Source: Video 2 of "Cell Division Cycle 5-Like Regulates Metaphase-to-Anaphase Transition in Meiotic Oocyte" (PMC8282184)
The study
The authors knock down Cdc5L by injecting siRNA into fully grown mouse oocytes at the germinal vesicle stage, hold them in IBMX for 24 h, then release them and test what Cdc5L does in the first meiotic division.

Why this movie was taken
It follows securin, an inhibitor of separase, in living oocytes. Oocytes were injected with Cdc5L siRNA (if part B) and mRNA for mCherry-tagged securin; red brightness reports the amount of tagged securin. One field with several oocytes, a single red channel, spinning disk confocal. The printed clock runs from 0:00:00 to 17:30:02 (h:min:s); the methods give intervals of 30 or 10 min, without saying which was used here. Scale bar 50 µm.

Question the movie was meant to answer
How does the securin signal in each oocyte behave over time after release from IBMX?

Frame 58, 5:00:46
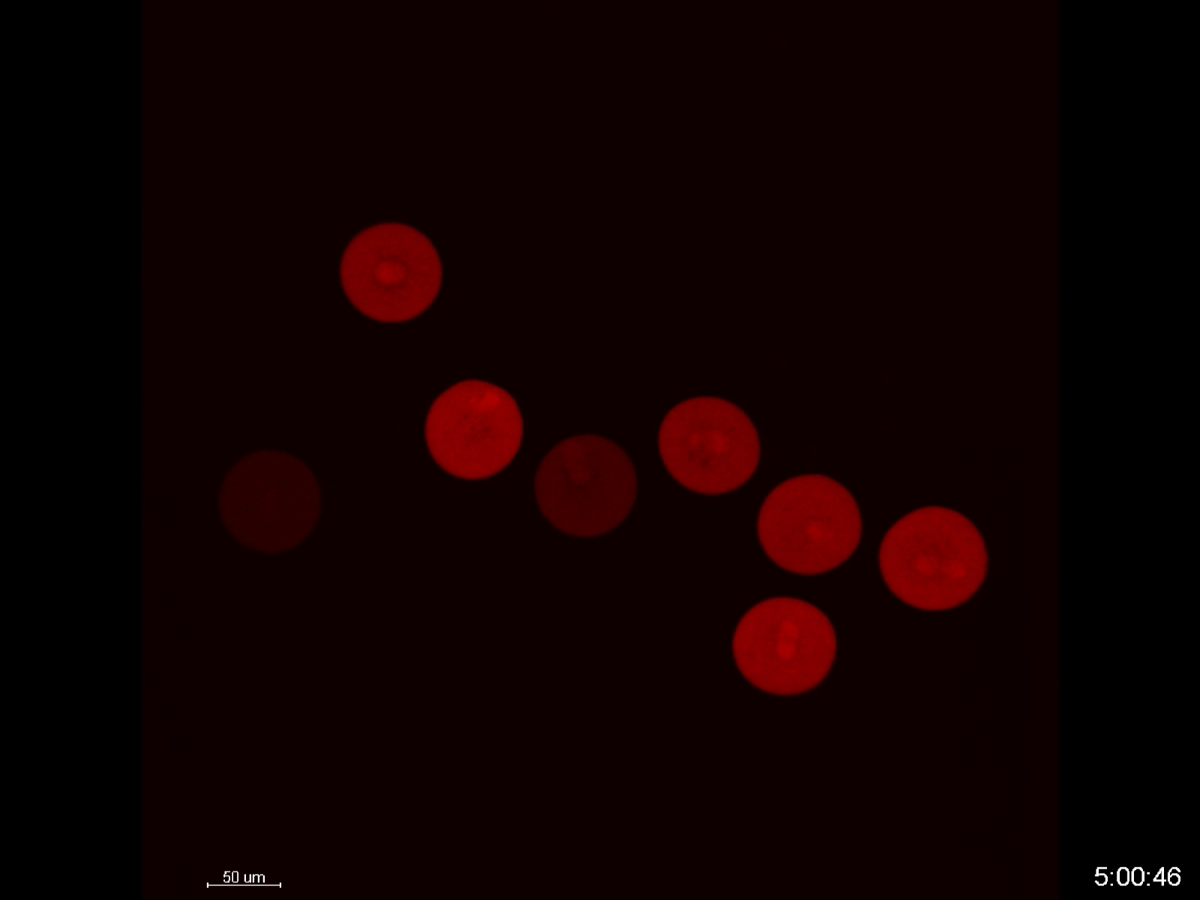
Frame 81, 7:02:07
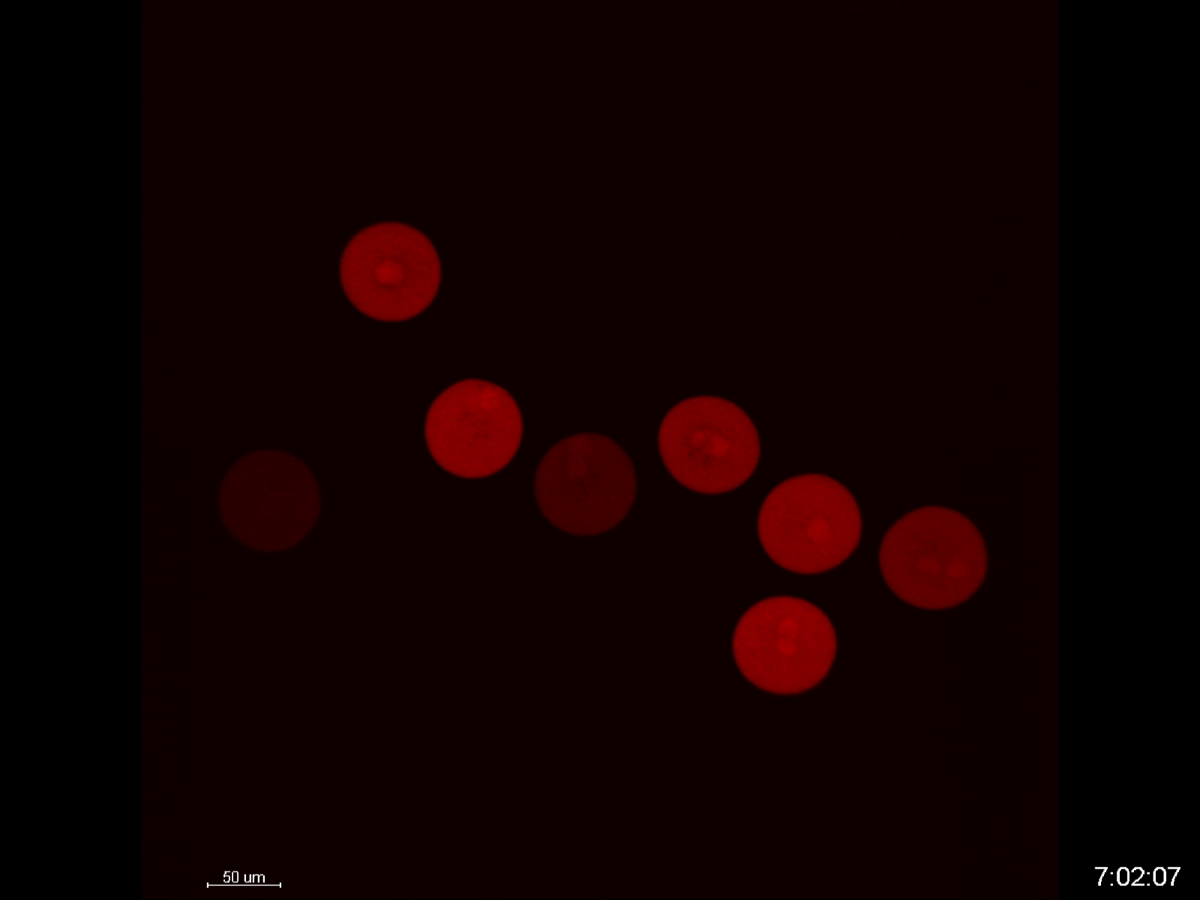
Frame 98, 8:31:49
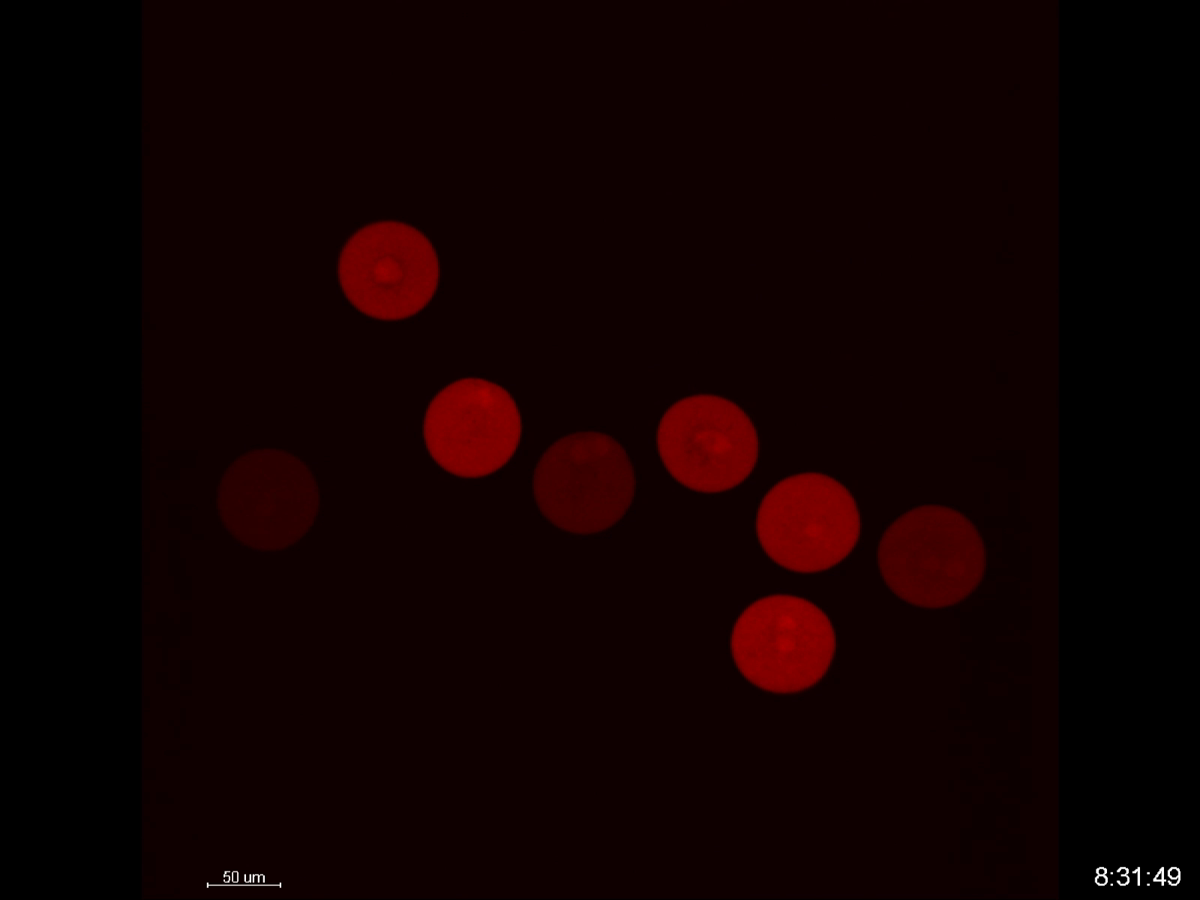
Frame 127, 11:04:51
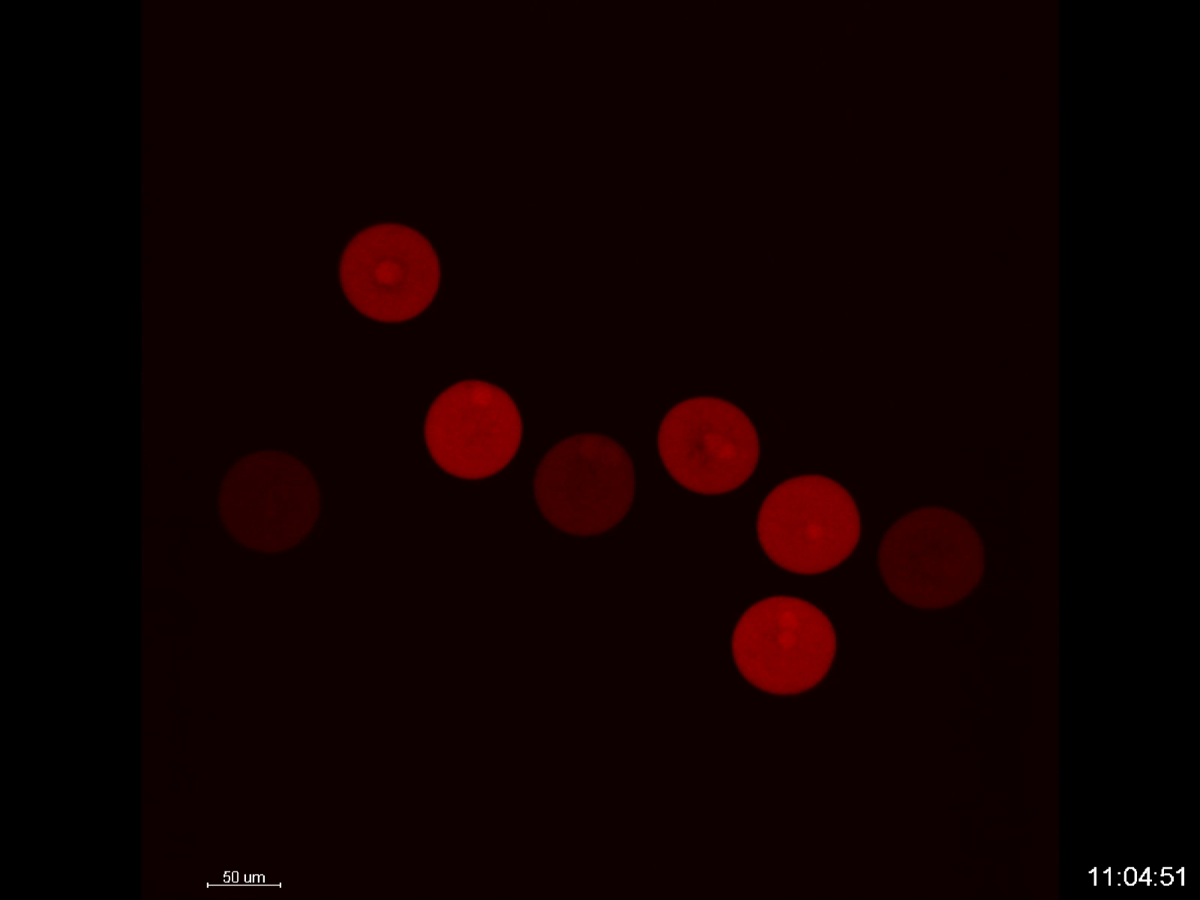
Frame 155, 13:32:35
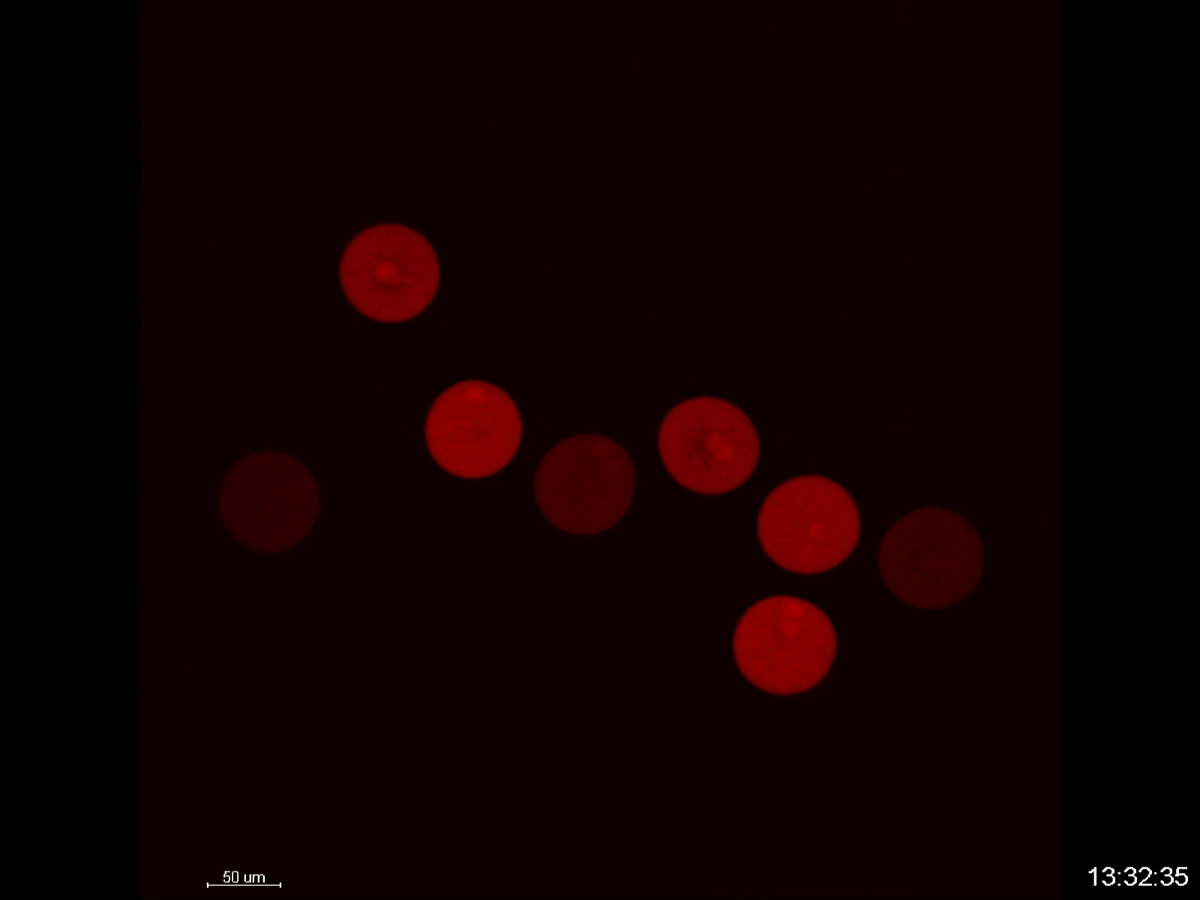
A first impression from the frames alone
One oocyte destroys about three quarters of its securin slowly, then stops at a stable level with no visible division. Seen: this cell dims alone from about 5:40, loses contrast in its paired patches by about 10:00, levels off near 12:00 at roughly a quarter of its start, and stays there for over five hours. It remains a single round profile. Bright neighbours under the same light exclude simple bleaching. Known (cited in the notes): mouse oocytes can lose securin while the checkpoint is active. Inference: APC/C may be weakly active, or may clear only securin that is not bound to separase, leaving a protected fraction. That would separate securin loss from anaphase. The plateau looks similar in brightness to the second-dimmest oocyte's unchanging level, which would suit a protected floor, but four other oocytes sit well above that level without falling, so a floor alone is not enough. An out-of-plane polar body, failing translation or a partly effective knockdown remain possible.

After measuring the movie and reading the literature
Slow securin loss, then a small shape change
One of eight mouse oocytes, probably Cdc5L-depleted, loses about three quarters of its tagged securin more slowly than any of nine control oocytes that lose theirs, and hours later shrinks and re-expands slightly without a visible polar body, which may be a slow or failed attempt to divide.

Whether this oocyte separated its chromosomes cannot be tested: the movie has no DNA, cyclin B1 or z-stack. Everything about it rests on 1 of 8 oocytes in one movie.

An oocyte leaves meiosis I when APC/C destroys securin and cyclin B1, freeing separase. The source paper reports that with Cdc5L knocked down securin stays 'almost unchanged'. One oocyte in the probable knockdown movie contradicts that average.

Its fall is real. Signal drops from 142 to 37 units and stays flat for five hours, while six of seven neighbours keep at least 0.93. The seventh, the brightest, also falls and ends at 0.77, so this cell does not dim alone. The decline starts near 3 h, not 5:40, accelerates, then halts.

Controls change the reading. Nine of ten lose securin and end at 0.19-0.52 of start. The quarter-level plateau is therefore ordinary as a fraction, though about 9 units above the control trend; a small protected pool is possible but not needed. The unusual feature is speed: 3.1 h from 75 to 25%, against 1.0-2.1 h in all nine.

'No visible division' holds in this plane, but the cell shrinks 2.5% by 13.2 h and re-expands. The same measure finds re-expansion in 9 of 9 falling controls and in 0 of 8 oocytes that kept 0.77 or more of their signal. Artificially dimming four neighbours does not create it.

Several measurements go against reading this as division. The change is smaller than in any falling control. One steady neighbour changes outline more, without reversing. Neighbours shrink as much, and after drift correction two rise 1.2-1.7% against 3.6% here. The measure was chosen after looking. The lag after half-loss is 4.4, 6.9 or 7.3 h depending on measure; it is longer than in all nine controls each time.

I favour a slow, delayed or abortive M-phase exit after incomplete knockdown, at 55%. Cdc5L protein falls only to about 56%, and 37% of knockdown oocytes still extrude a polar body. Knockdown level, APC/C activity and M-phase exit in this cell are inferred, not seen. Continued metaphase arrest with unrelated deformation remains possible, at 28%.

The paper neither describes nor shows this cell. Figure 4B's small error bar fits poorly with its inclusion, but axes differ. Nearest in print, nocodazole-held mouse oocytes slowly lose tagged securin without a polar body (PMC8280194). What is left as new is one oocyte's slow loss and long lag. Imaging securin with cyclin B1 and DNA in z-stacks would decide it.

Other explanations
1. Securin loss truly uncoupled from division, the oocyte staying in metaphase I, with the small shape change unrelated (rotation, slow deformation). For: no polar body; hours between loss and shape change; neighbour 4 deforms without securin loss. Against: the reversal seen in 9 of 9 falling controls and 0 of 8 others. About 28%.

2. Clearance of excess securin not bound to separase, leaving a protected fraction. For: published in mouse meiosis I; the two brightest oocytes at the start are the two that fall; the plateau is about 9 units above the control trend. Against: the third brightest ends at 0.93; the other faller stops at about 119, not 37; 9 of 9 falling controls leave a residue of similar fraction. About 10% as the reason for the plateau; it could add to the early slow phase.

3. Artefact, bleaching or a dying cell. Against: neighbours steady, edge width constant, no saturation, flat plateau for 5 h, dimming control negative. About 4%.

4. Failing translation with ordinary turnover. Simple exponentials fit badly, but it cannot be excluded without cycloheximide or an mCherry-only control. About 3%.

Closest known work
Nearest: PMC8280194 (passages opened). Mouse oocytes destroy non-separase-bound securin in prometaphase I; in nocodazole, which blocks polar body extrusion in over 98%, tagged securin still declines gradually from about 13 h after GVBD. Same: slow loss of tagged securin without a polar body. Differs: drug-held checkpoint; here probable Cdc5L knockdown, loss mostly done by 9 h of the movie clock, a plateau, and a late small shape change.

PMC8358270 (passages opened): exogenous securin loss in meiosis I takes about 2-3 h; here about 6 h by 10-90% fit.

PMC4418673 (passages opened): with nicotinamide, securin falls on a normal schedule by Western blot although exit is impaired. Differs: pooled oocytes, drug, normal timing.

PMC3220673 (passages opened): cyclin B1 loss and polar body timing under the checkpoint; no such case in the passages read.

PMC9747930, PMC3185060: seen in search only.

Left as new: only the single knockdown oocyte with slow loss and a 4-7 h lag to a small, reversible shape change.

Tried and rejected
Bleaching (6 of 7 neighbours steady). Saturation and background drift. Focus loss (edge width constant). Exponential decay with or without a floor. A shared brightness floor (control plateaus rise with start). Dimming as cause of the radius recovery: synthetic dimming of four neighbours gives 0.00 px. Outline change alone as a sign of division: rejected as non-specific, since neighbour 4 exceeds this cell. Shrinkage alone: rejected, since neighbours shrink as much. Fixed 0.45 px onset threshold: fired at time zero in several controls, so three other lag measures were used. An unseen polar body as proof of arrest: rejected, since some falling controls show only weak in-plane signs.

